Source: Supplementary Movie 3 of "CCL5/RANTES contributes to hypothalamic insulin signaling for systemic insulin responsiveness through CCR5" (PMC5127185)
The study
The authors compare wild-type, CCR5-knockout and CCL5-knockout mice, and neurons cultured from wild-type and CCR5-knockout mice, to test whether CCL5 and CCR5 have a role in insulin signalling and glucose handling in the hypothalamus.

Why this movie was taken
It belongs to a set of three live recordings of the glucose transporter GLUT4. Primary hypothalamic neurons in culture were given a plasmid for GLUT4 joined to GFP; green shows where the tagged transporter is. Here the neurons are wild type and the treatment is CCL5; the other two movies show wild-type and CCR5-knockout neurons given insulin. One panel, green channel only, with plain grey bars at the sides. No clock, scale bar or label is printed in the two frames seen, and the frame interval, the imaging depth and the moment CCL5 was added are not stated in the text available. The file has 29 frames.

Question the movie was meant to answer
How are the GLUT4-GFP signals distributed in wild-type hypothalamic neurons exposed to CCL5, and do they change or move over time?

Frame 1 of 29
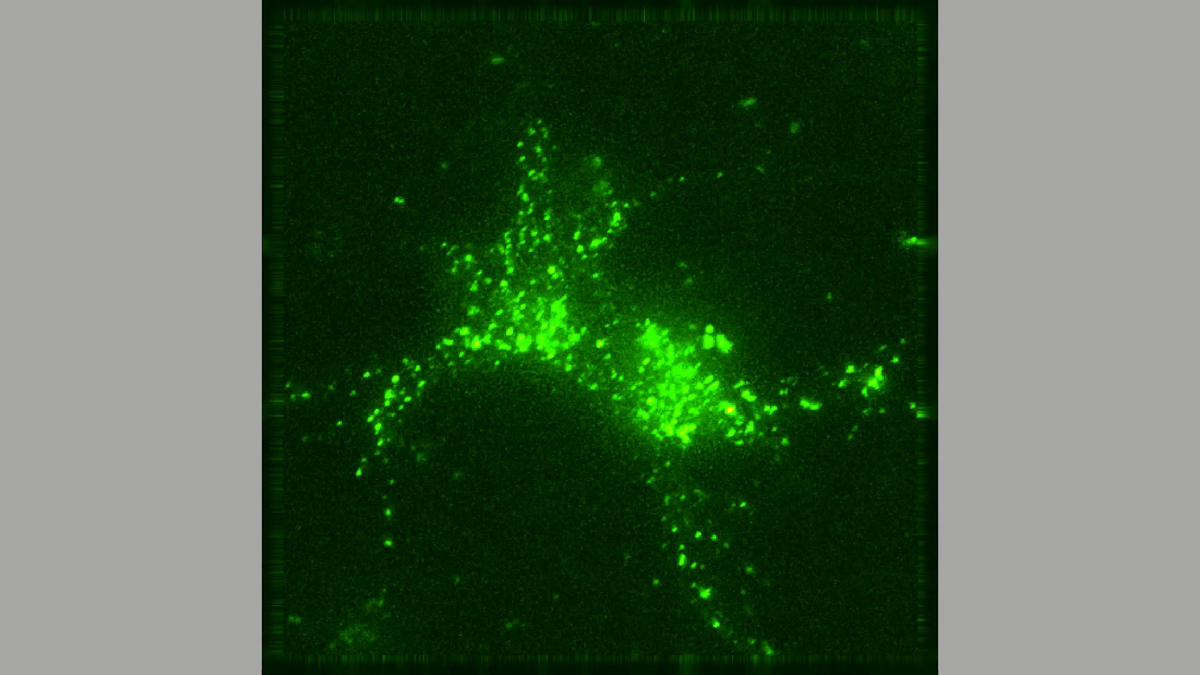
GLUT4 is a glucose transporter that works only at the cell surface, and cells control uptake by deciding how much of it to keep there. In fat and muscle, most GLUT4 waits in endosomes, the trans-Golgi region and small storage vesicles; insulin, through PI3K, Akt and AS160, frees those vesicles to travel, dock and fuse, and endocytosis later retrieves the transporter. Some hypothalamic neurons also make GLUT4. The experiment asks whether CCL5, presumably acting through the G-protein-coupled receptor CCR5, can engage this traffic without added insulin.

Here the neurons hold most visible GLUT4-GFP in internal compartments: the tag sits in discrete puncta rather than tracing a continuous surface outline. Puncta crowd into two dense masses, probably the cell-body regions of two neighbouring neurons, though one cell with a broad branch point is possible. There they merge into what may be Golgi and recycling endosomes. Others string out singly along several tapering processes, as expected of carriers on microtubule tracks, so the transporter already reaches the neurites.

One frame cannot show which puncta move or whether any lie at the membrane, and overexpression may enlarge the internal pool. Because the time of CCL5 addition is unknown, this may not be an untreated baseline.

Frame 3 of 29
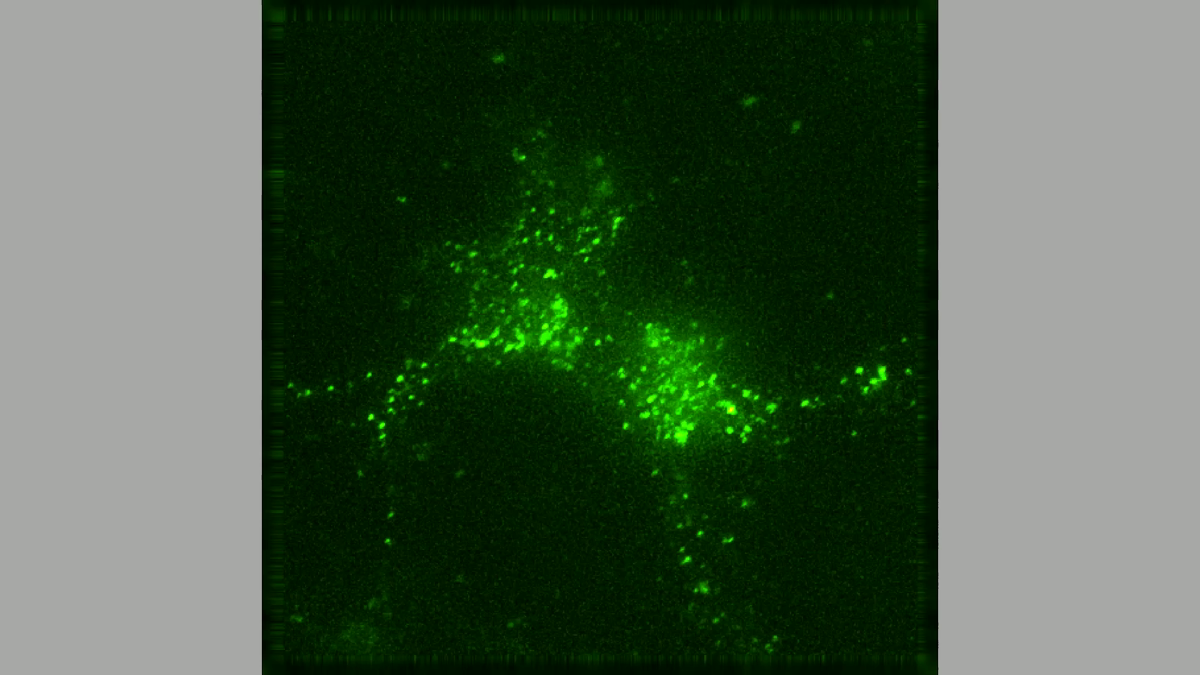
The neurons keep GLUT4 mostly in internal compartments, but the visible pool dims by about 30% in both dense masses and in most processes. A group of large, bright puncta beside the right-hand mass is gone by frame 2, and that mass then thins from a merged clump into separable puncta. Loss is only mildly uneven: the upper processes of the left-hand cell lose the most distinct puncta, while many persist along its lower edge and in the rightward neurite. Small changes in spacing are compatible with vesicle transport, but individual carriers cannot be followed reliably at this sampling.

If CCL5 is driving vesicles to fuse, their GLUT4 would spread into the plasma membrane and the puncta would dim. No continuous surface outline appears, though diluted transporter could be too faint to see. Bleaching or focus drift is at least as likely, since the haze away from the cells also falls by about a fifth; some specks outside the cells fade too, but others hold steady. This is not yet evidence of translocation.

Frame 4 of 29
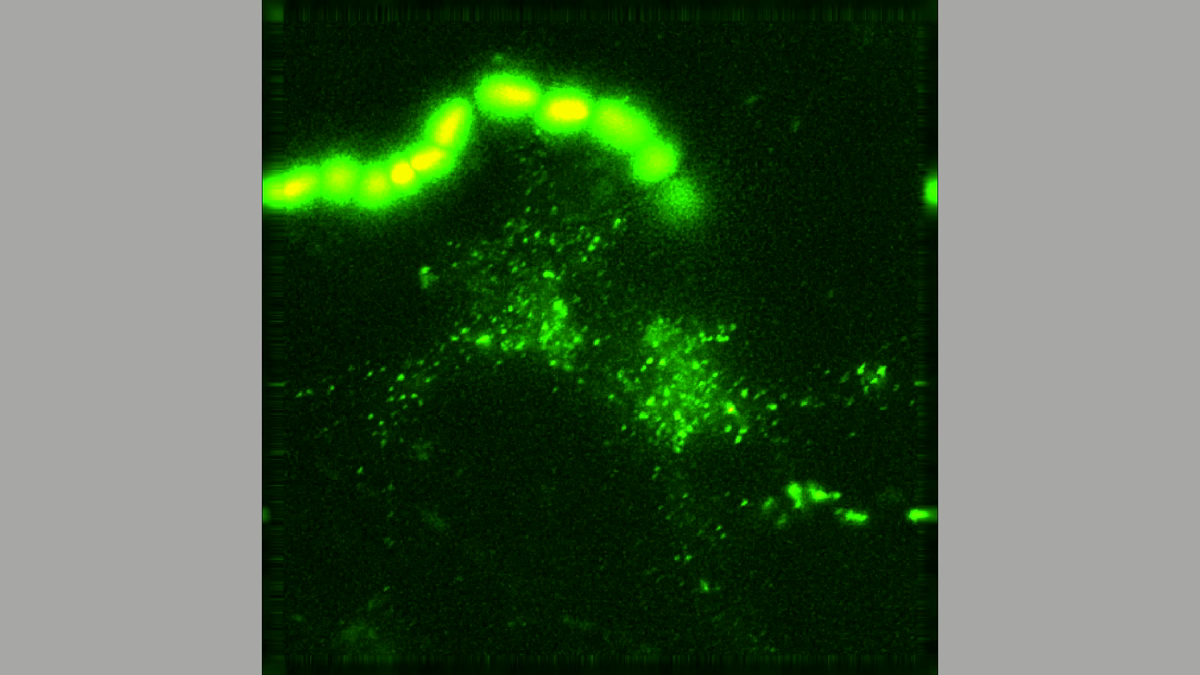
The neurons still hold GLUT4 in internal puncta, and the punctate pool keeps dimming. Carriers thin out along the lower-left and downward neurites, and the left cell's lower edge breaks from a near-continuous row into smaller spots, while both central masses persist. A few bright puncta now sit at the upper right margin of the right-hand mass and a small cluster lies left of the other cell, which may be vesicle movement or new material entering focus.

The huge beaded chain above the cells is unlikely to be GLUT4 traffic. Each bead dwarfs any vesicle, and no process lay along that path before. It is probably one fluorescent particle or cell fragment drifting past while successive focal planes were collected; a beaded, degenerating neurite is less likely. The clumps at lower right may be similar.

No surface outline emerges, so fusion driven by CCL5 remains undemonstrated. Bleaching, focus or display scaling could explain the fading.

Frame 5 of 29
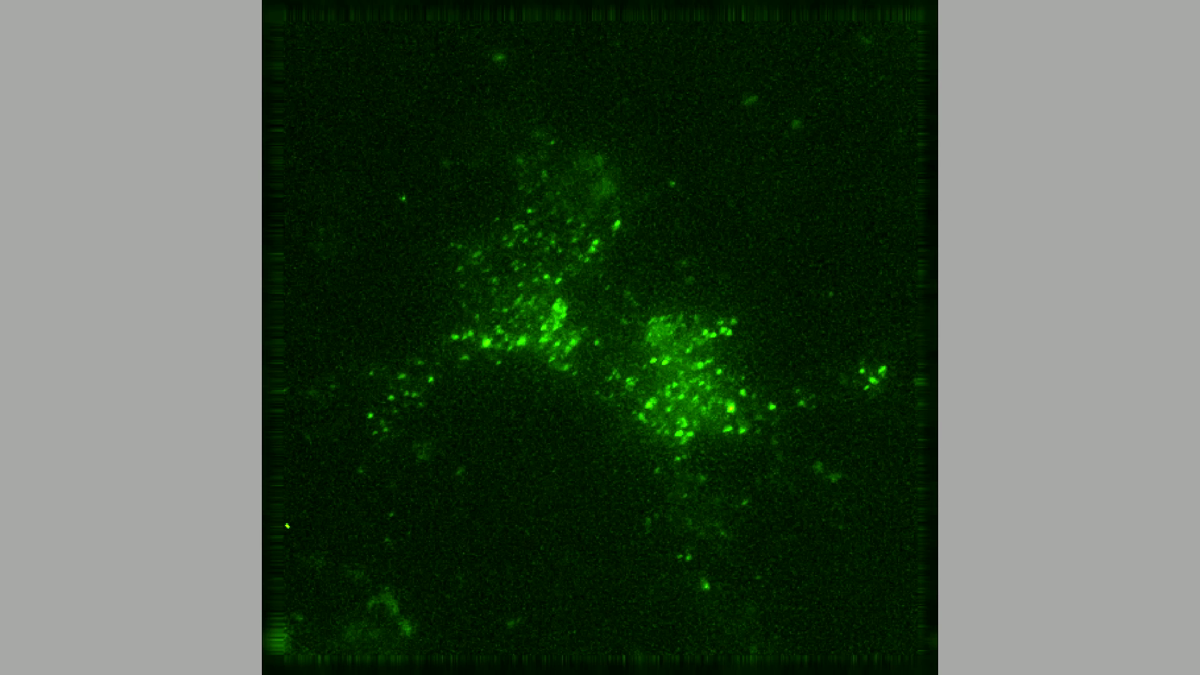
The neurons keep GLUT4 in much the same internal compartments. The cluster along the left cell's lower edge, the puncta at the right-hand mass's upper margin and the group far out on the rightward neurite all hold their places, so these are probably slow or tethered endosomes rather than carriers in rapid transit.

Fading continues everywhere. Both masses lose about a fifth of their signal in this step, and the distal left and downward neurites lose more puncta. In the right-hand mass, the puncta dim more than the haze between them, so the haze stands out without gaining. It could include GLUT4 in surface membrane, small unresolved vesicles or out-of-focus light, but no outline forms, so CCL5-driven insertion is still not shown. A fall shared by cell-body regions and neurites fits bleaching, with a small focus change possible. The blurred patch at the left cell's upper end is not new: it was already there among the puncta at the start.

The beaded chain and lower-right clumps have gone from where they lay, supporting drifting material. The cluster left of the left cell vanished too, so it was probably debris, not vesicle movement.

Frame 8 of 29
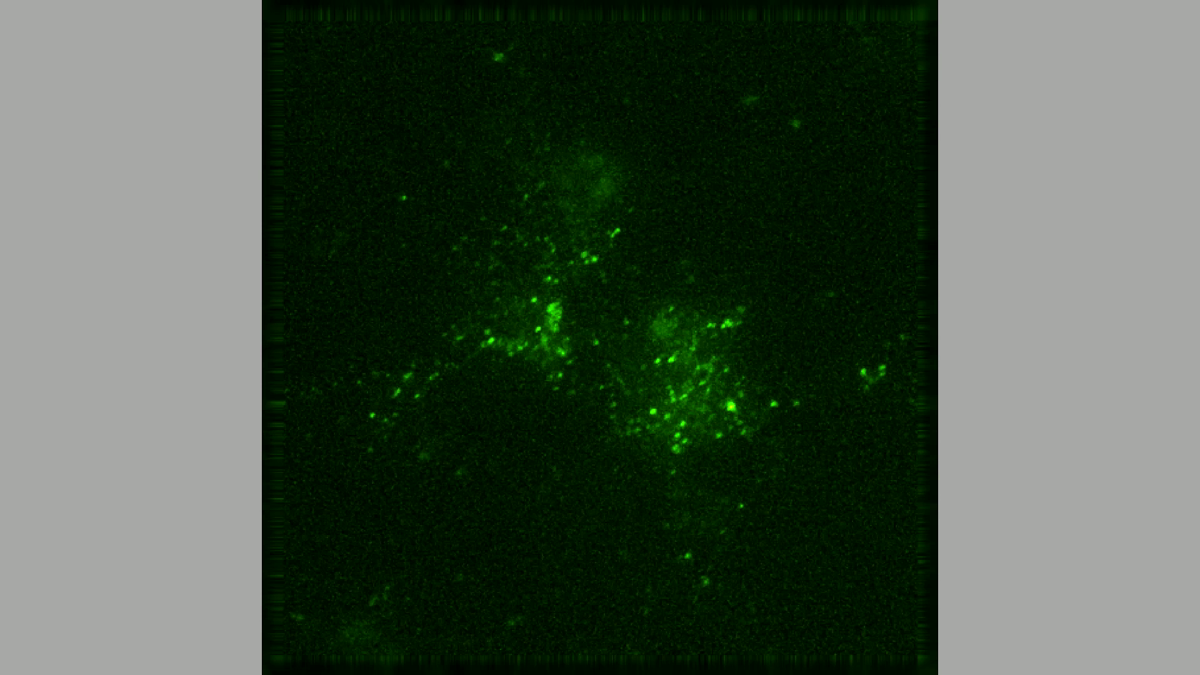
The neurons lose more of their punctate GLUT4 step by step, most clearly in the upper and outer left cell, while the right-hand mass thins to fewer separate puncta. A stable subset stays: the compact clump in the left cell, the row at the right-hand mass's upper margin, the large punctum on its right side and the nearby pair in the rightward neurite. These are probably sorting or recycling endosomes, or lysosomes holding overexpressed protein. Puncta in the lower-left neurite persist but change spacing, compatible with short-range transport.

Small vesicles emptying into the surface could leave such a residue, but the right-hand haze also declines and no outline appears, so insertion remains unsupported. Smooth patches at the left cell's upper end and the right-hand mass's upper left outlast many puncta, perhaps ER or out-of-focus cytoplasm. Several specks outside the cells hardly fade, arguing against display scaling alone; bleaching and focus remain plausible. The left cell's lower-edge puncta now dim, so my reading of that row as stable was too strong.

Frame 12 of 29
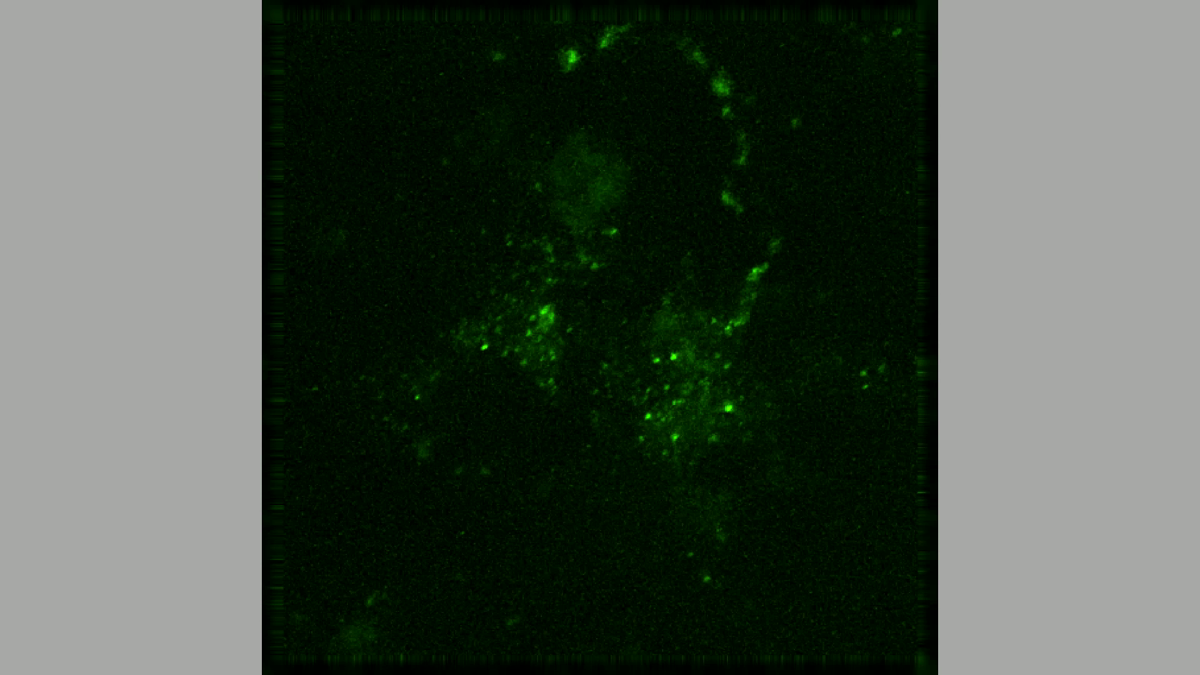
The neurons go on losing visible GLUT4 throughout: both masses lose about 40% of their signal over this interval and the neurites a similar share, so the lower-left process and the rightward neurite, dimmer to begin with, keep only a few faint puncta. The large punctum on the right-hand mass's right side keeps its place. The compact clump in the left cell persists but creeps away from the right-hand mass by about a tenth of the rounded body's width, while specks outside the cells stay put. This could be slow organelle movement or a local change in cell shape.

The smooth region above the left cell stands out as a fuller, rounded body from frame 9, nearly free of puncta. It may be a neuronal soma with tagged protein in ER or unresolved vesicles, so I was too ready to call the punctate masses cell bodies. A separate pale patch in the lower-left field brightens in the same frame, so a focus change probably contributes. With no brighter rim, surface insertion remains unproven, and bleaching plus that focus change is still sufficient for the fading.

Beaded trails come and go within single frames, from the left in frame 9 and as a wide arc in frame 12. This recurrence strengthens the drifting-particle reading. The arc meets a knob at the right-hand mass's upper margin that was already there from frame 9, so the contact is probably overlap, not a new neurite.

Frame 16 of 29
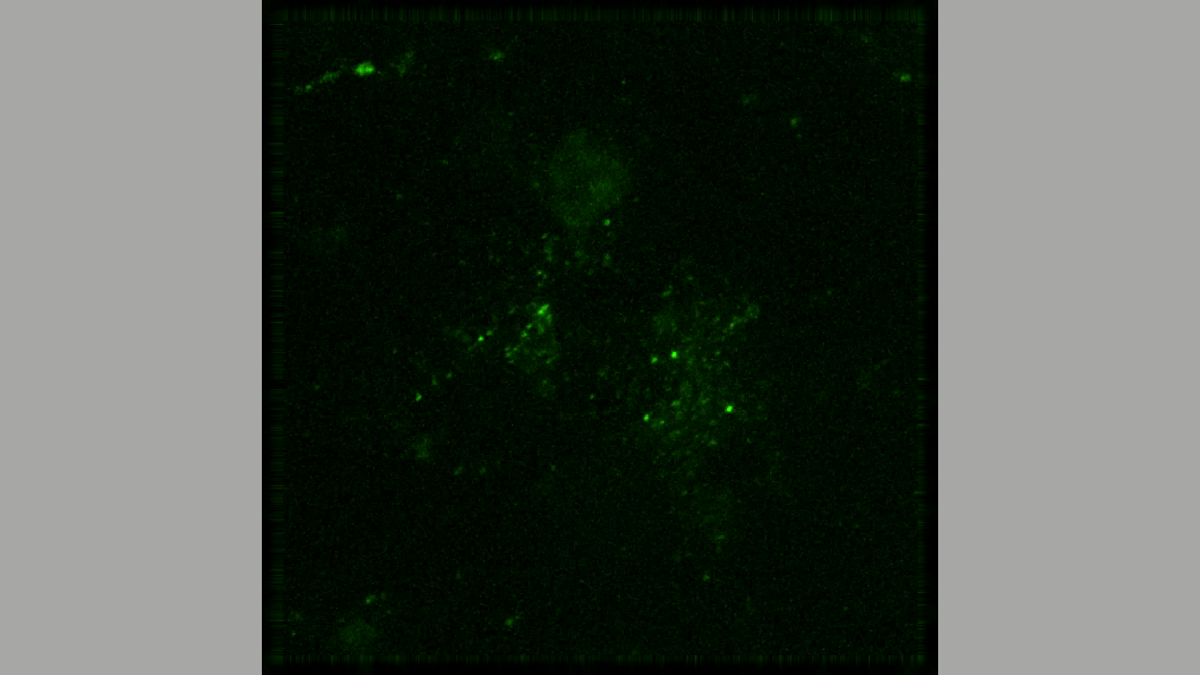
The neurons keep a shrinking set of GLUT4-rich compartments while the smaller puncta go on fading. In the right-hand mass, the upper pair and the large right-side punctum nearly hold their places, but one bright spot at its lower edge and the distal group in the rightward neurite nearly disappear. The survivors are probably tethered endosomes or lysosomes.

Some short-range movement is credible. A punctum below the smooth rounded body shifts toward it between frames 13 and 14, by about an eighth of the body's width, and settles at the new place by frame 15 while its neighbours stay put, so this is not stage drift. A fainter spot lies near the old position, so one punctum fading as another brightens cannot be ruled out. Puncta in the left cell's lower-left process now read as a single-file row, consistent with carriers along microtubules, though their identities cannot be followed.

The rounded body dims little and gains no brighter rim. With no surface signal replacing lost puncta, CCL5-driven insertion remains unsupported; bleaching or focus change still suffices.

Beaded trails keep appearing for single frames. The knob at the right-hand mass's upper right margin stays as a short stub now that the arc has gone. It was there before the arc arrived, so it is probably part of the cell or debris adhering to it rather than a remnant of the trail.

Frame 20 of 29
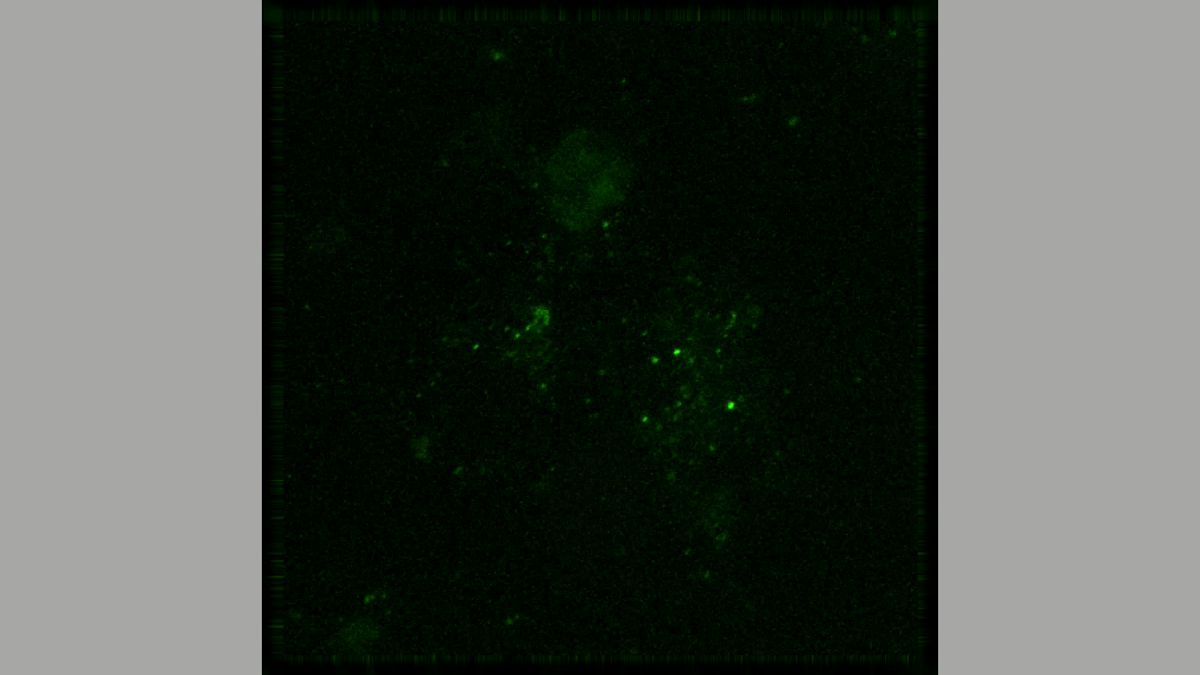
The neurons keep a few long-lived GLUT4 compartments while the smaller puncta around them go on fading. In the right-hand mass, the upper pair, the large right-side punctum and a lower-left spot stay nearly in place. Their small shifts are not shared: the right member of the pair and the right-side punctum edge upward, the left member stays still, and the lower-left spot edges the other way. They are probably loosely tethered endosomes or lysosomes in a cell that is slowly changing shape. The left cell keeps its compact clump, now opening into an arc, but the lower-left process loses most of its row of puncta. None can be followed leaving, so export along microtubules is not shown.

The loss is selective: the large right-side punctum and the rounded body hardly dim. I was too ready to say that bleaching alone would suffice, because uniform bleaching should dim these too, unless saturation hides it in the punctum, or the rounded body's light is not GFP. A slight focus shift, or small vesicles dispersing or fusing, could contribute. The rounded body still gains no rim, so CCL5-driven surface insertion remains unsupported.

The stub on the right-hand mass persists, so it is probably attached to the cell, whereas another beaded trail lasts only one frame.

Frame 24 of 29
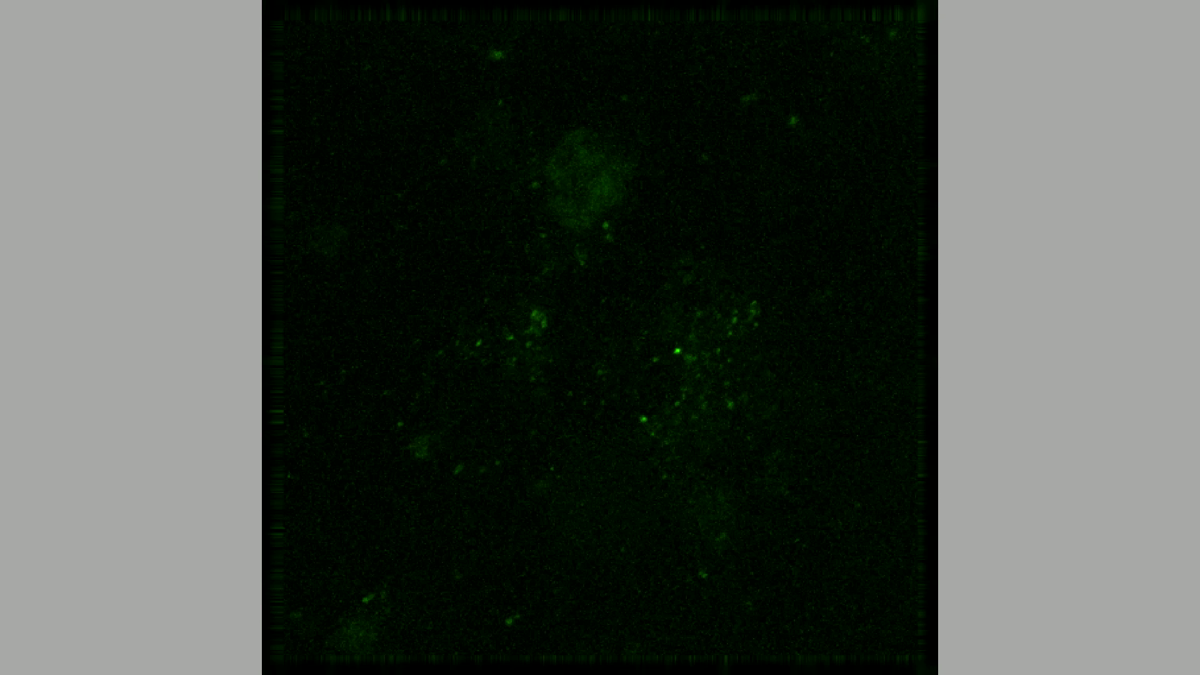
The neurons still hold GLUT4 in internal compartments, but one of the most durable gives way. The large right-side punctum in the right-hand mass dims sharply between frames 20 and 21 without changing place, then fades to a weak spot by frame 24. The left member of the upper pair also fades, while its bright partner and the lower-left spot persist, so bleaching or display scaling alone fits poorly. The compartment may have moved out of focus or lost GLUT4 by budding or fusion; no spreading halo marks fusion. My reading of this punctum as one that hardly dims no longer holds.

Small puncta are no longer simply disappearing: several become distinct at the right-hand mass's upper right margin, and a second emerges below the rounded body, through short-range movement or a focus change. The left cell's compact clump loosens into separate spots. The rounded body stays smooth and rimless, leaving CCL5-driven surface insertion undemonstrated.

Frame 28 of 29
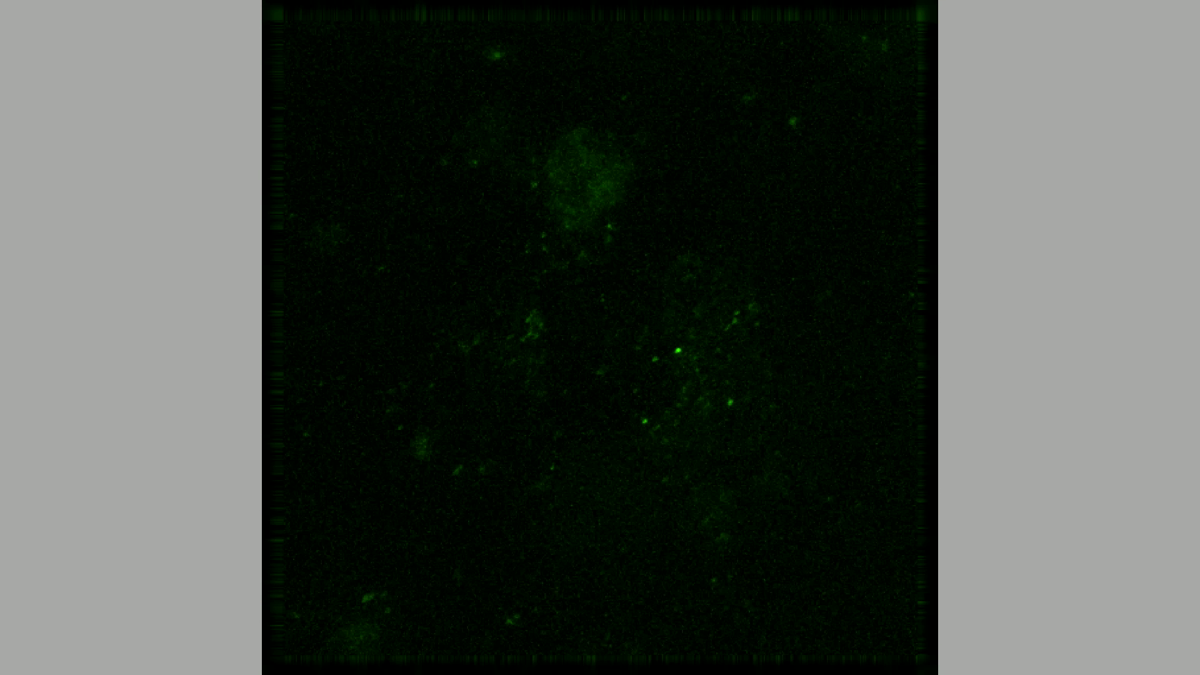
The neurons keep GLUT4 in internal compartments to the end of this interval, and two that had faded partly come back. In the right-hand mass, the right-side punctum is weak and broad in frame 25, then sharpens and brightens through frame 28 in nearly the same place, reaching about half its frame 20 peak. Its summed signal rises only slightly, so most of the gain is sharper focus. The left member of the upper pair also becomes somewhat more distinct. Bleached GFP would not recover like this, and a vesicle emptied by fusion should not refill so neatly in place. Small vertical movement or focus drift is more likely, although GLUT4-rich vesicles could have refilled these compartments or replaced them. My suggestion that the right-side punctum lost GLUT4 by budding or fusion is therefore weakened, but not excluded, because the recovery is incomplete.

Smaller puncta still thin out across the right-hand mass, and the left cell's clump dims as its neighbours fade. A few spots emerge below the rounded body, which remains smooth and rimless. The neurons thus show local rearrangement and net loss of visible puncta, but no demonstrated CCL5-driven surface insertion.

